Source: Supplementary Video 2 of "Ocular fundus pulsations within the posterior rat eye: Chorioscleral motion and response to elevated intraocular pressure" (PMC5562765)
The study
The authors use optical coherence tomography (OCT) in living, anaesthetised albino (Sprague Dawley) rats to measure heartbeat-related axial motion between the retina and the chorioscleral complex (choroid and sclera), and map blood flow with OCT angiography (OCTA).

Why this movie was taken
To view a larger area of the back of the eye in a control rat at physiological eye pressure. Nine datasets acquired around the optic nerve head were stitched. Left: en-face map of chorioscleral velocity relative to the retina, colour scale -20 (dark blue) to +20 µm/s (orange-red), time gated to the heart cycle; the sequence covers one heart cycle, possibly repeated. It is reconstructed from scans over many beats, so seams and horizontal stripes can be artefacts. Right: OCTA vessel map of the same area, apparently a still reference; blue, superficial retinal capillary plexus (SCP); green, deeper retinal capillary plexus (DCP); red, chorioscleral plexus (CS). No clock or scale bar; a single dataset spans about 1.5 mm.

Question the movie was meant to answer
How does pulsatile motion vary across the fundus and through the heart cycle, and does its pattern bear any relation to the blood vessels?

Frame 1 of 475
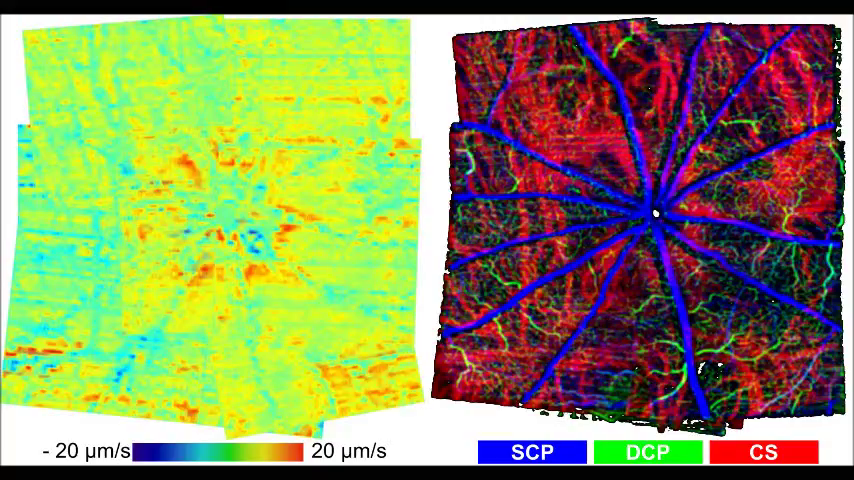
The back of a living rat's eye is supplied by two circulations. Retinal arteries and veins radiate like spokes from the optic nerve head and connect with the superficial and deep capillary plexuses. Behind the retina, the choroid is fed by posterior ciliary arteries and lies against the stiffer sclera. Each systole drives extra blood into the eye faster than it drains, so the choroid probably swells and recoils with every beat, several times per second in an anaesthetised rat. The map reports how fast the chorioscleral complex moves axially relative to the retina, testing whether this motion varies across the fundus and follows vessels.

At this moment most of the chorioscleral complex is moving: its velocity is weakly positive, a few µm/s, over more than four fifths of the fundus. One frame cannot say whether that motion is building or fading. The tissue around the nerve head is livelier, with strong positive patches beside small negative ones, perhaps where vessels enter the eye. A weak negative streak runs outward along the path of one retinal vessel, possibly reflecting its own pulsation or shadowing beneath it. The straight-edged, more negative block at the periphery probably reflects stitching rather than anatomy.

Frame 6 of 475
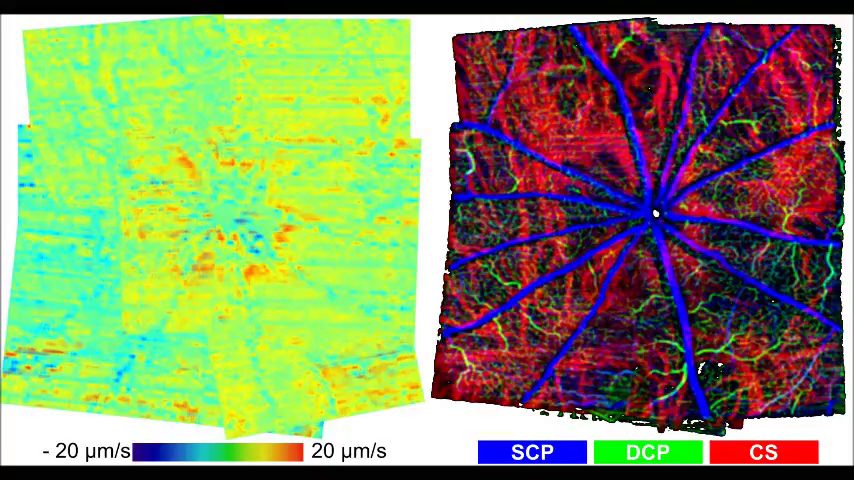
The chorioscleral complex is slowing relative to the retina: its weak positive velocity slips toward zero across most of the fundus, including around the nerve head and in the strongly positive peripheral block. Since the map reports velocity rather than position, this suggests the tissue is nearing the end of a small excursion, as the choroid's filling and drainage come close to balance. Whether it is nearly full or nearly empty remains open, because the scale does not say which sign means toward the retina.

The slowing appears in a single step after an unchanged stretch, probably because each cardiac-phase map is held for several frames, so its speed cannot be read here. The broad fading fits a pressure pulse that reaches this whole small area almost together. The tissue around the nerve head keeps mixed positive and negative patches, but the strongly positive area there has already halved, so these patches belong at least partly to the pulse. The negative streak along one retinal vessel persists.

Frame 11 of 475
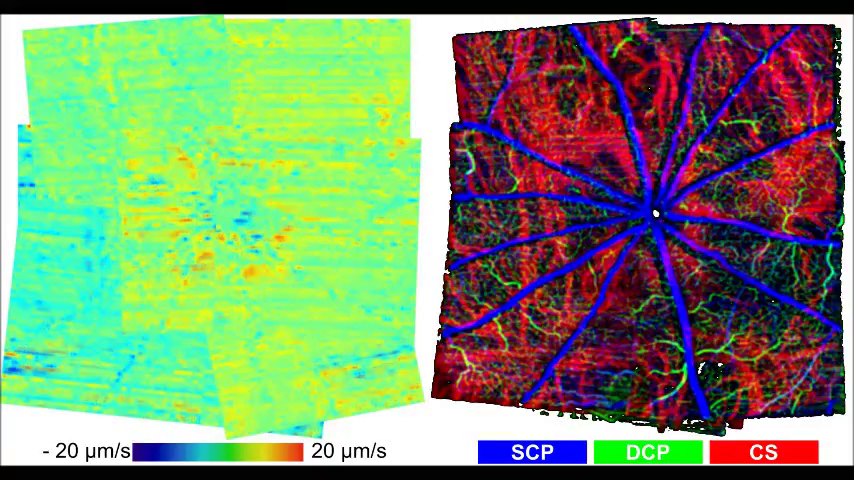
The chorioscleral complex keeps decelerating relative to the retina, and parts of it have now passed through zero into weak negative velocity. The ring of tissue around the optic nerve head, which held the strongest positive patches, is losing them: they shrink and pale at nearly the same sites. This suggests that much of this signal belongs to the heartbeat, with a larger swing than elsewhere. Branches of the posterior ciliary arteries enter close to the nerve, so pulsatile filling there is probably strong.

The nerve head centre stays near zero with small negative spots, which may reflect large vessels disturbing the measurement. In the positive peripheral block most of the signal drains away, while a thin oblique negative line persists, vessel-like but not clearly matched to one. One side turns negative ahead of the rest, but it was already the more negative side and its border is straight, so a constant velocity offset in that dataset is more likely than a travelling wave.

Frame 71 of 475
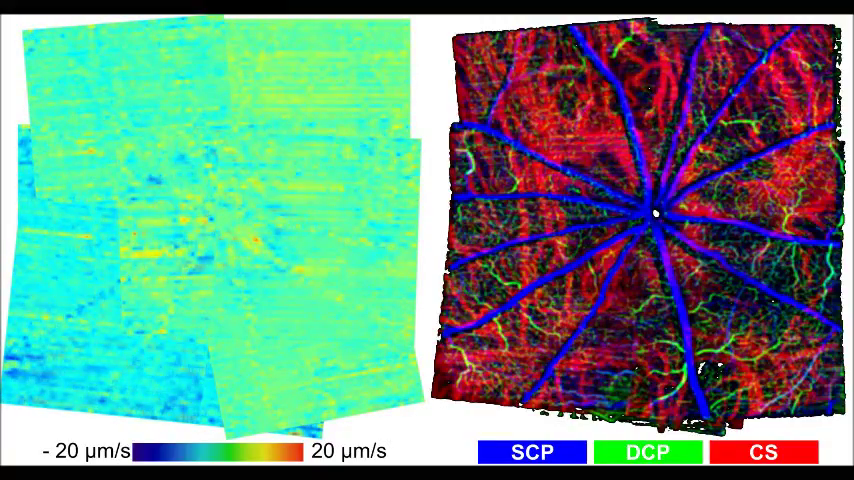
The chorioscleral complex finishes decelerating and settles into a long, slow negative drift relative to the retina. Most of the fall comes early in the interval, and the velocity then barely changes. A brief, stronger phase followed by a prolonged weak reversal would fit rapid systolic filling and slow diastolic drainage and recoil, though without an ECG trace or sign convention this is inference.

With the general motion low, the tissue around the nerve head shows a spoke-like mix of small positive and negative patches, several positive ones lying on retinal vessels. The largest, beside the disc, climbs from near zero to about 4 µm/s as its surroundings fall, so it moves against the general pulse; pulsation or distorted signal of the vessel crossing it could do this. Late in the drift a beaded negative line also roughly follows a retinal vessel. The more negative sector stays offset throughout, further weakening a travelling wave.

At the end, positive stripes return near the nerve head, possibly as some scan lines catch the next upstroke; gating jitter remains an alternative.

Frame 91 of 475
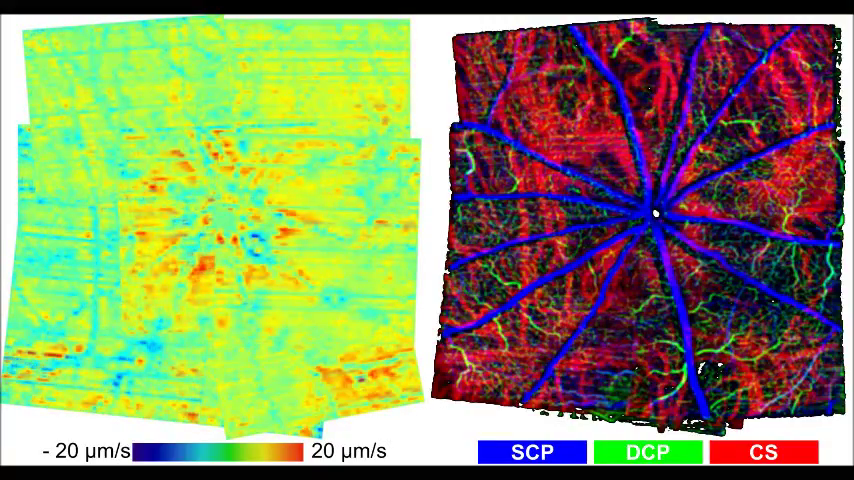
The chorioscleral complex enters a new phase of the beat, accelerating from its weak negative drift to positive velocity relative to the retina across most of the fundus. This rise is much quicker than the preceding drift and probably marks systolic blood entering the choroid faster than it drains. It supports reading the earlier positive stripes as the start of an upstroke.

The pulse is uneven. Tissue around the optic nerve head gains strong positive patches, as expected if nearby posterior ciliary branches deliver much of the inflow, while the disc itself stays near zero. Between the patches, narrow near-zero or negative spokes roughly follow the retinal vessels, whose own pulsation or shadow may alter the measured retina-to-choroid motion. One peripheral corner also strengthens sharply, though its banding leaves artefact possible.

The more negative sector rises together with its neighbours and by about as much, yet much of it only reaches zero and its seam remains visible. It therefore keeps the beat but sits on a lower baseline, which fits a velocity offset in that dataset.

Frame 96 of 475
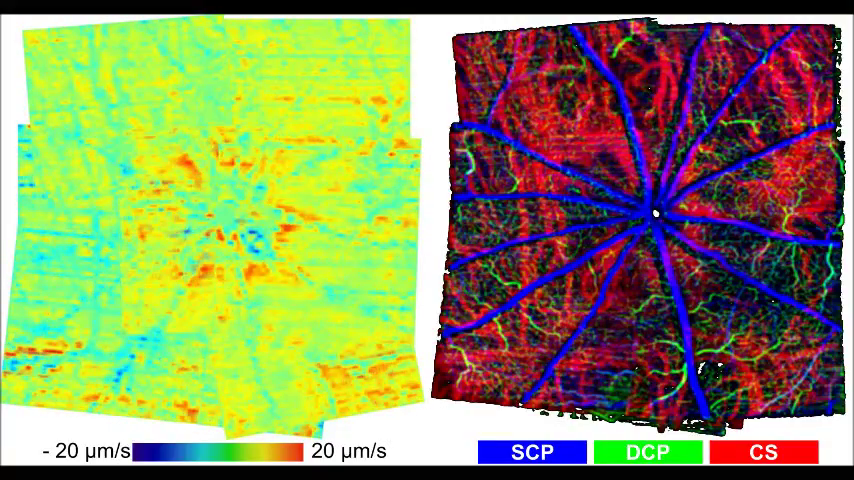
The chorioscleral complex stays in its fast positive phase, and the rise is now levelling off: most of the fundus holds a weak positive velocity, a little more even than before as several long negative stripes fade. If positive velocity marks filling, as I have assumed, inflow still exceeds drainage and the choroid is still thickening.

Strong positive patches persist around the optic nerve head and partly regroup, one lengthening into a short arc beside the disc. This fits strong local filling from posterior ciliary branches, though scan noise probably contributes to their changing outlines. The beaded negative line is clearer and follows one retinal vessel outward, strengthening the link to that vessel's own pulsation or shadow. Another negative line crosses the radial vessels and lies directly over a large vessel in the chorioscleral angiogram, so a choroidal origin is likely.

Much of the more negative sector stays near zero or weakly negative behind a visible seam, still consistent with an offset.

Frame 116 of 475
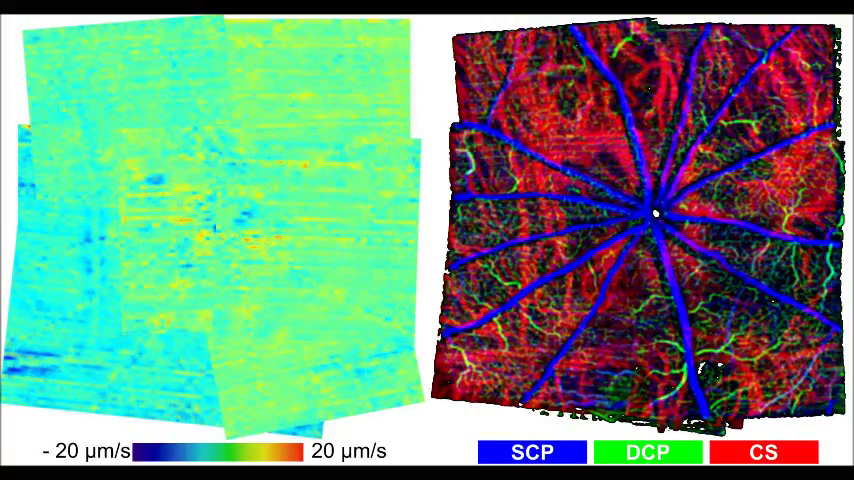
The chorioscleral complex passes the end of its fast positive phase: velocity falls through zero across the fundus, and much of it is now weakly negative. If positive means filling, the choroid has just reached its greatest thickness, and drainage and elastic recoil are overtaking inflow. The positive phase has been brief compared with the long negative drift, as expected for a systolic pulse followed by slow run-off.

Positive patches around the nerve head shrink as the general motion slows, and one peripheral corner drops from strongly positive to near zero or slightly negative. This repeats the earlier fall so closely that the movie may be replaying the same cycle. In the more negative sector, strips on either side of the main choroidal line sharpen, while the beaded line along a retinal vessel merges with its surroundings.

That sector crosses into negative early, as a lower baseline would make it do; a negative velocity offset in that dataset explains this better than a difference in timing.

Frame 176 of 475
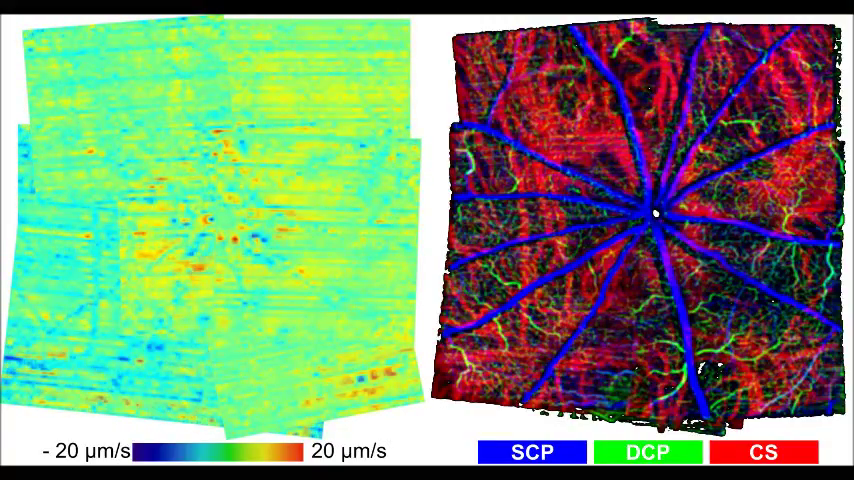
The chorioscleral complex completes its slow negative phase and accelerates again. Velocity falls early, then holds weakly negative for most of the interval, before positive bands appear near the nerve head and the upstroke spreads across most of the fundus. This again fits prolonged drainage and recoil, then rapid systolic filling, if positive means filling.

The pattern reproduces the earlier drift and rise so exactly that the movie almost certainly loops one gated cycle, and repeats cannot count as independent beats.

Tissue beside the disc stays positive through the drift, but turns partly negative as its surroundings accelerate, so it does not simply follow general choroidal filling; retinal vessel motion or distorted signal near the disc could contribute. The beaded negative line along a retinal vessel emerges late in the drift and deepens relative to its flanks on the upstroke. The negative sector rises too, yet stays below its neighbours, supporting an offset.

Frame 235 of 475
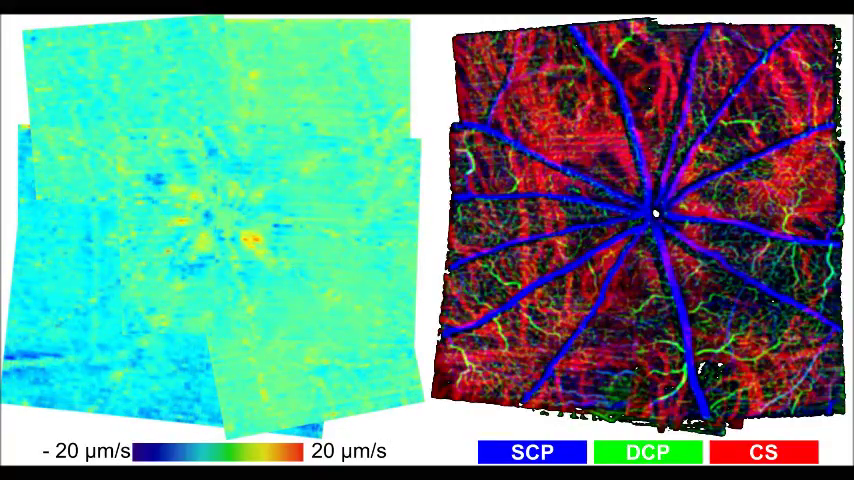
The chorioscleral complex runs through its fast positive phase, peaks early, then decelerates more gradually through zero into a weak negative drift. If positive means filling, choroidal inflow surges and then wanes until drainage and elastic recoil take over. Filling would continue until velocity crosses zero, so the choroid would be thickest well after the velocity peak.

Tissue around the optic nerve head has the liveliest swing in both directions. Patches on one side of the disc that are strongly positive at the peak become more negative than their surroundings during the drift. This fits larger local filling and recoil near posterior ciliary inflow better than a fixed offset.

One small area beside the disc does the opposite, negative during the upstroke and positive during the drift. Pulsation of nearby retinal vessels might displace the reference retina there, though distorted signal remains possible. The offset sector again falls below its neighbours.

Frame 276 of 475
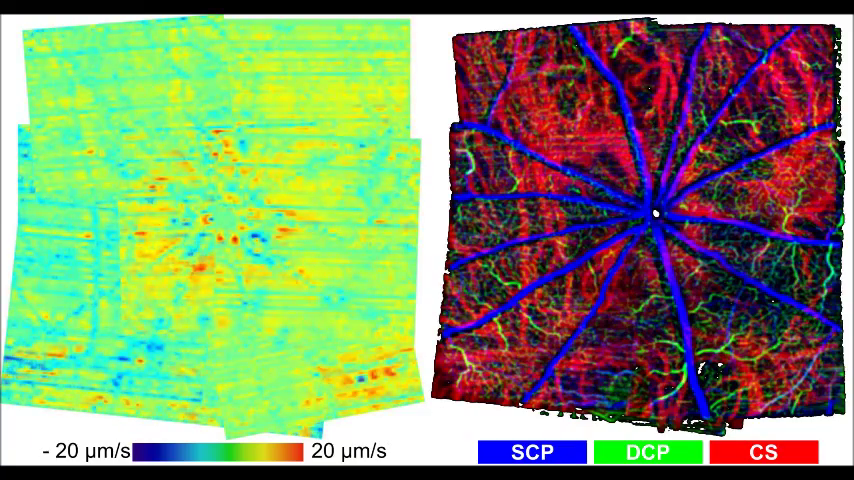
The chorioscleral complex ends its slow negative drift and enters the rapid positive phase again. Velocity barely changes for about half the interval, then rises steeply across most of the fundus. If positive means filling, drainage and elastic recoil give way to systolic inflow. Since the movie loops, this is not independent confirmation.

Tissue on one side of the nerve head swings from negative to strongly positive, while the small patch across the disc loses its positive signal and becomes partly negative, so the opposed motion recurs. The early, strong positive area stops at a straight dataset border, so I gave posterior ciliary inflow too much credit; differences between datasets contribute.

In the offset sector, the main line over a large choroidal vessel is slightly less negative than its flanks during drift but more negative during the upstroke. It swings about half as much, perhaps because large vessels alter local motion or the signal. The line along a retinal vessel loses its beading but stays below its flanks.

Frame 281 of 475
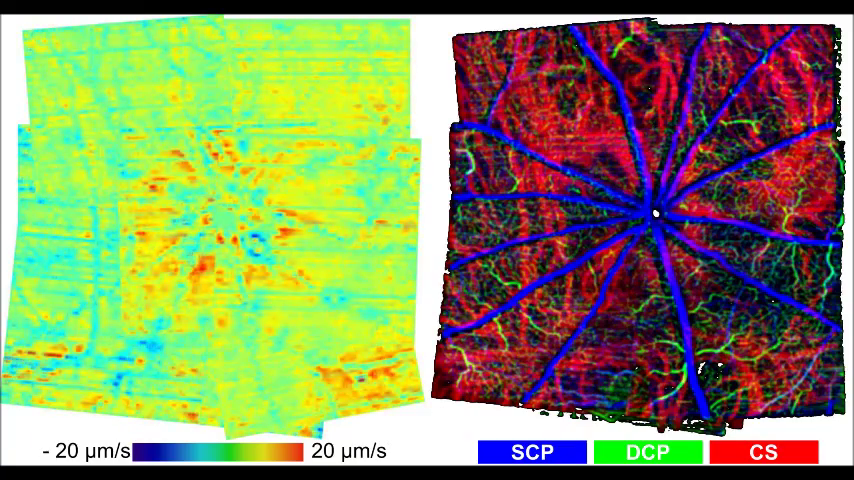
The chorioscleral complex accelerates further into its positive phase, and most of the fundus now moves together, as expected if systolic inflow is outrunning drainage and the choroid is thickening. The tissue around the nerve head responds most: strong positive patches enlarge and merge into radial wedges on nearly all sides, with near-zero or negative gaps roughly along the retinal vessels, while the disc stays near zero. Tissue beyond the earlier straight border rises too but does not catch up, and the strongest patch still ends squarely there, so the datasets differ in more than anatomy.

The small area beside the disc becomes more negative as its surroundings rise, again favouring opposed motion or a distorted signal over weak filling.

In the offset sector, the lines over choroidal vessels stand out more. The clearest follows one large choroidal vessel but largely stops at the seam with the neighbouring dataset. Its fit to the vessel supports an anatomical origin, and its abrupt end suggests that the measurement also matters.

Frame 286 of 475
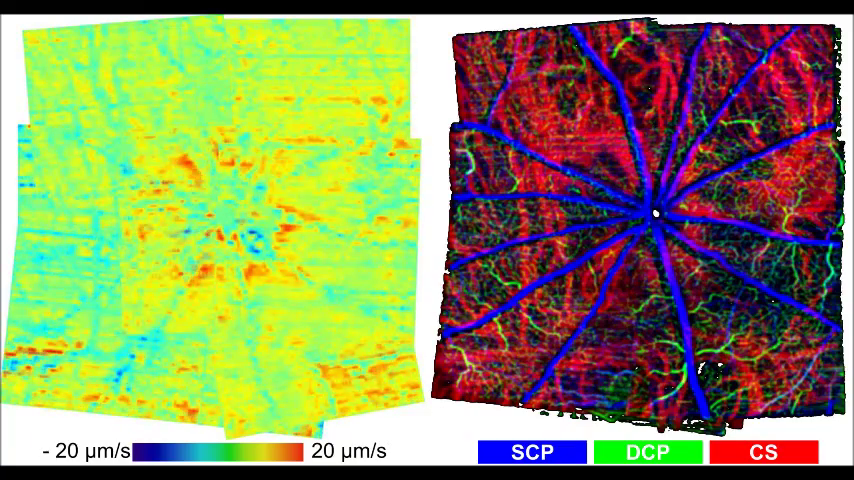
The chorioscleral complex is near the crest of its fast positive phase. Most of the fundus holds a weak positive velocity and gains little more, so if positive means filling, inflow is close to its peak and the choroid is still thickening. The same levelling-off followed the earlier upstroke, as expected from a looped cycle.

Around the nerve head the tissue evens out. On one side the strongest patch shrinks, while an arc and another patch near the disc strengthen. These shifting sites suggest slightly different local timing or scan noise more than fixed inflow points. The small area beside the disc stays negative, now a broken ring, so its opposed signal persists at the crest.

In the offset sector, the main line over a choroidal vessel pales and breaks up a little. It may therefore accelerate slightly late, and not only swing less as I proposed. The beaded negative line along a retinal vessel re-emerges, again pointing to that vessel's pulsation or shadow.

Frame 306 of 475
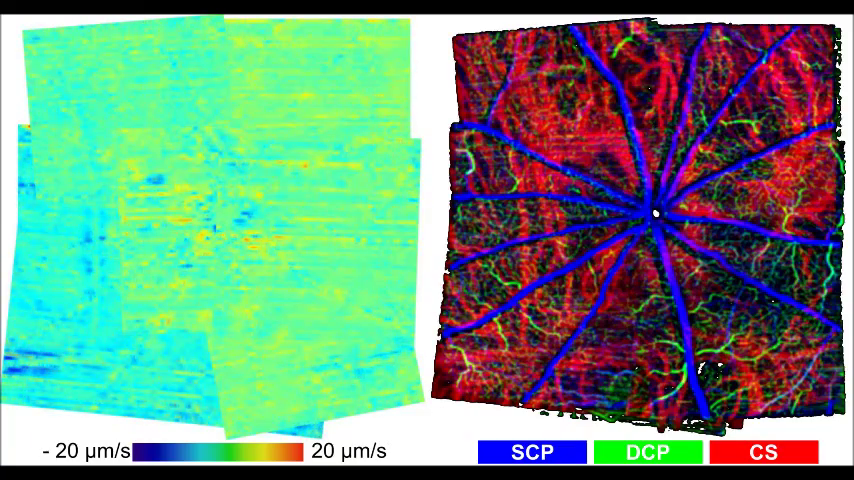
The chorioscleral complex leaves its velocity crest and decelerates, at a fairly steady rate that is fastest midway, reaching zero or weak negative velocity across most of the fundus. If positive means filling, systolic inflow has waned until drainage and elastic recoil match or exceed it, so the choroid is at or just past its greatest thickness.

The most active tissue loses most: strong positive patches around the nerve head shrink to scattered mixed spots, and one peripheral corner falls to near zero or slightly negative. In the offset sector, a peripheral area streaked with strong positive stripes becomes strongly negative. Such a reversal cannot come from a fixed offset alone, though scan noise could enlarge it.

The negative ring beside the disc breaks into mixed spots, but new negative spots appear closer to the disc. I treated this area as one patch moving oppositely; shifting vessel motion or distorted signal now seems likelier. The beaded line along a retinal vessel again blends into its negative surroundings.

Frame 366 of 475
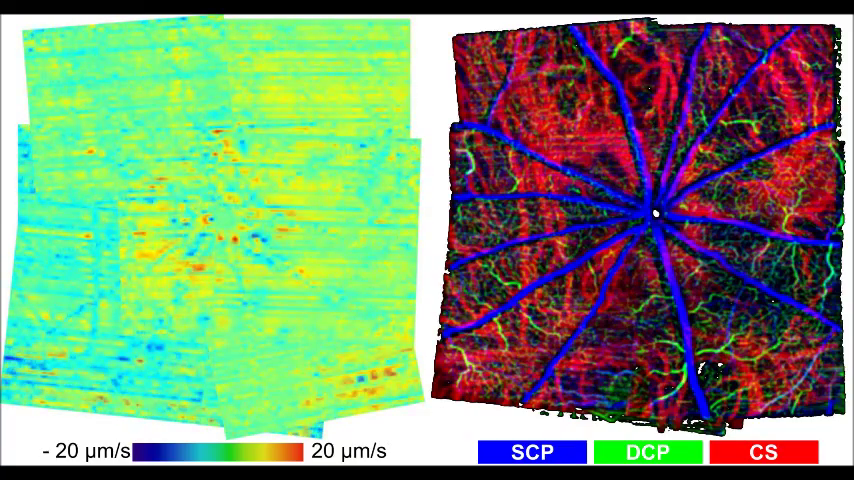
The chorioscleral complex sinks through the rest of its deceleration, drifts at a nearly constant weak negative velocity, then accelerates rapidly to positive across most of the fundus. If positive means filling, the choroid drains and recoils slowly until systolic inflow overtakes drainage, as in the earlier, looped passages.

Scan-line stripes fade during the drift and return with the upstroke. Small gating errors matter most when velocity changes quickly, so much of the striping is probably jitter. The strong negative streaks in the offset sector's corner follow scan lines and end beside positive ones, so I read too much tissue reversal into them.

The area beside the disc re-forms as one positive patch during the drift, then breaks up on the upstroke. Its site and phase recur with the loop, so this adds no new support, but it lies on a retinal vessel, whose pulsation could oppose the general motion. The beaded line along a retinal vessel emerges late in the drift, while lines over choroidal vessels pale, then turn relatively negative on the upstroke, supporting their smaller or later swing.

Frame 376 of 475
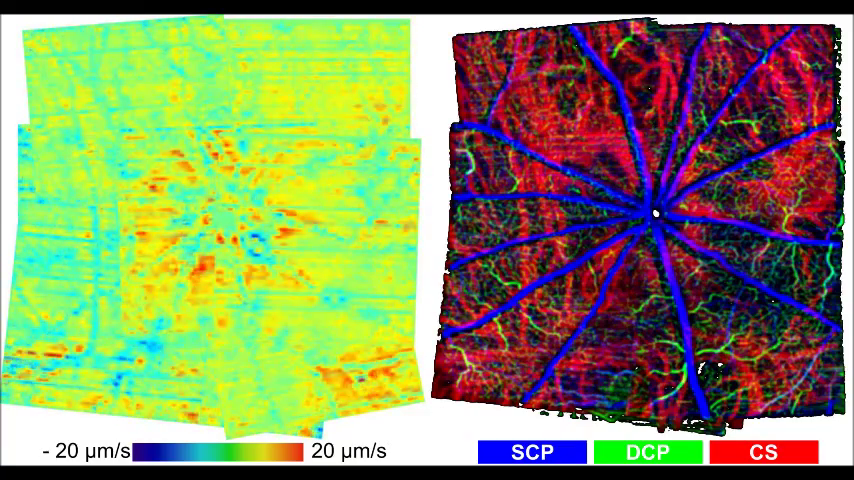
The chorioscleral complex accelerates further through its upstroke, and most of the fundus now moves positively. If positive means filling, systolic inflow is outpacing drainage by a growing margin and the choroid is thickening. The gain comes in two similar steps; strong positive patches spread around the nerve head and one peripheral corner strengthens, while the disc stays near zero. The area beside the disc becomes a clearer negative ring as its surroundings rise, repeating its opposed phase.

The offset sector rises from negative to near zero or weakly positive in the same two steps as the rest, and by about as much or more, so its motion keeps time and only its baseline is lower. Its corner turns from mostly negative to streaked positive; I may have dismissed its swing as jitter too readily.

The relatively negative lines over choroidal vessels now run more clearly through this sector. Their fit to the vessels favours anatomy, probably large choroidal vessels that move less than the tissue between them or disturb the signal.

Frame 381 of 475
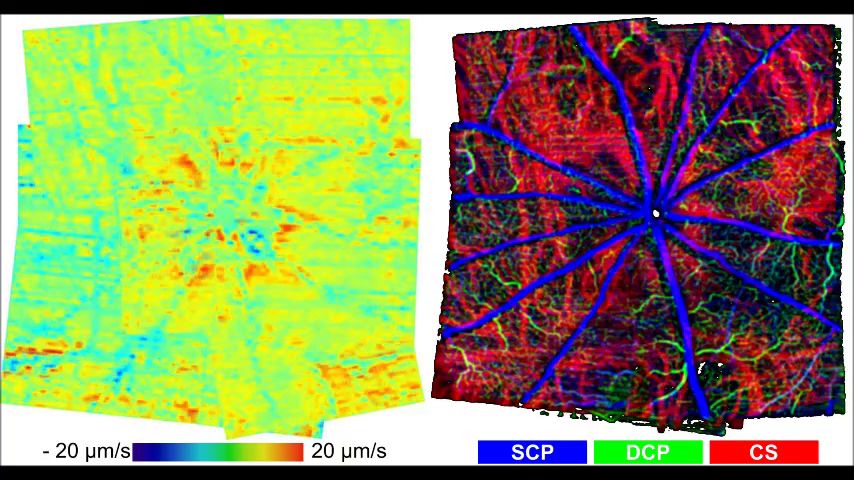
The chorioscleral complex reaches the crest of its fast positive phase: most of the fundus keeps a weak positive velocity and gains little more. If positive means filling, inflow is near its maximum excess over drainage, and the choroid is still thickening rather than already full.

Around the nerve head, the strongest patch shrinks while an arc on the disc's other side consolidates, and the negative ring persists. In the offset sector, the main line over a choroidal vessel pales slightly and fragments, so it may accelerate a little late, while the beaded negative line becomes clearer along the outer course of one retinal vessel. These details repeat the crest 95 frames earlier, so they are fixed in one looped cycle and say nothing new about beat-to-beat reproducibility.

Five such cycles fill the movie exactly, and the opening frame was this same velocity crest.

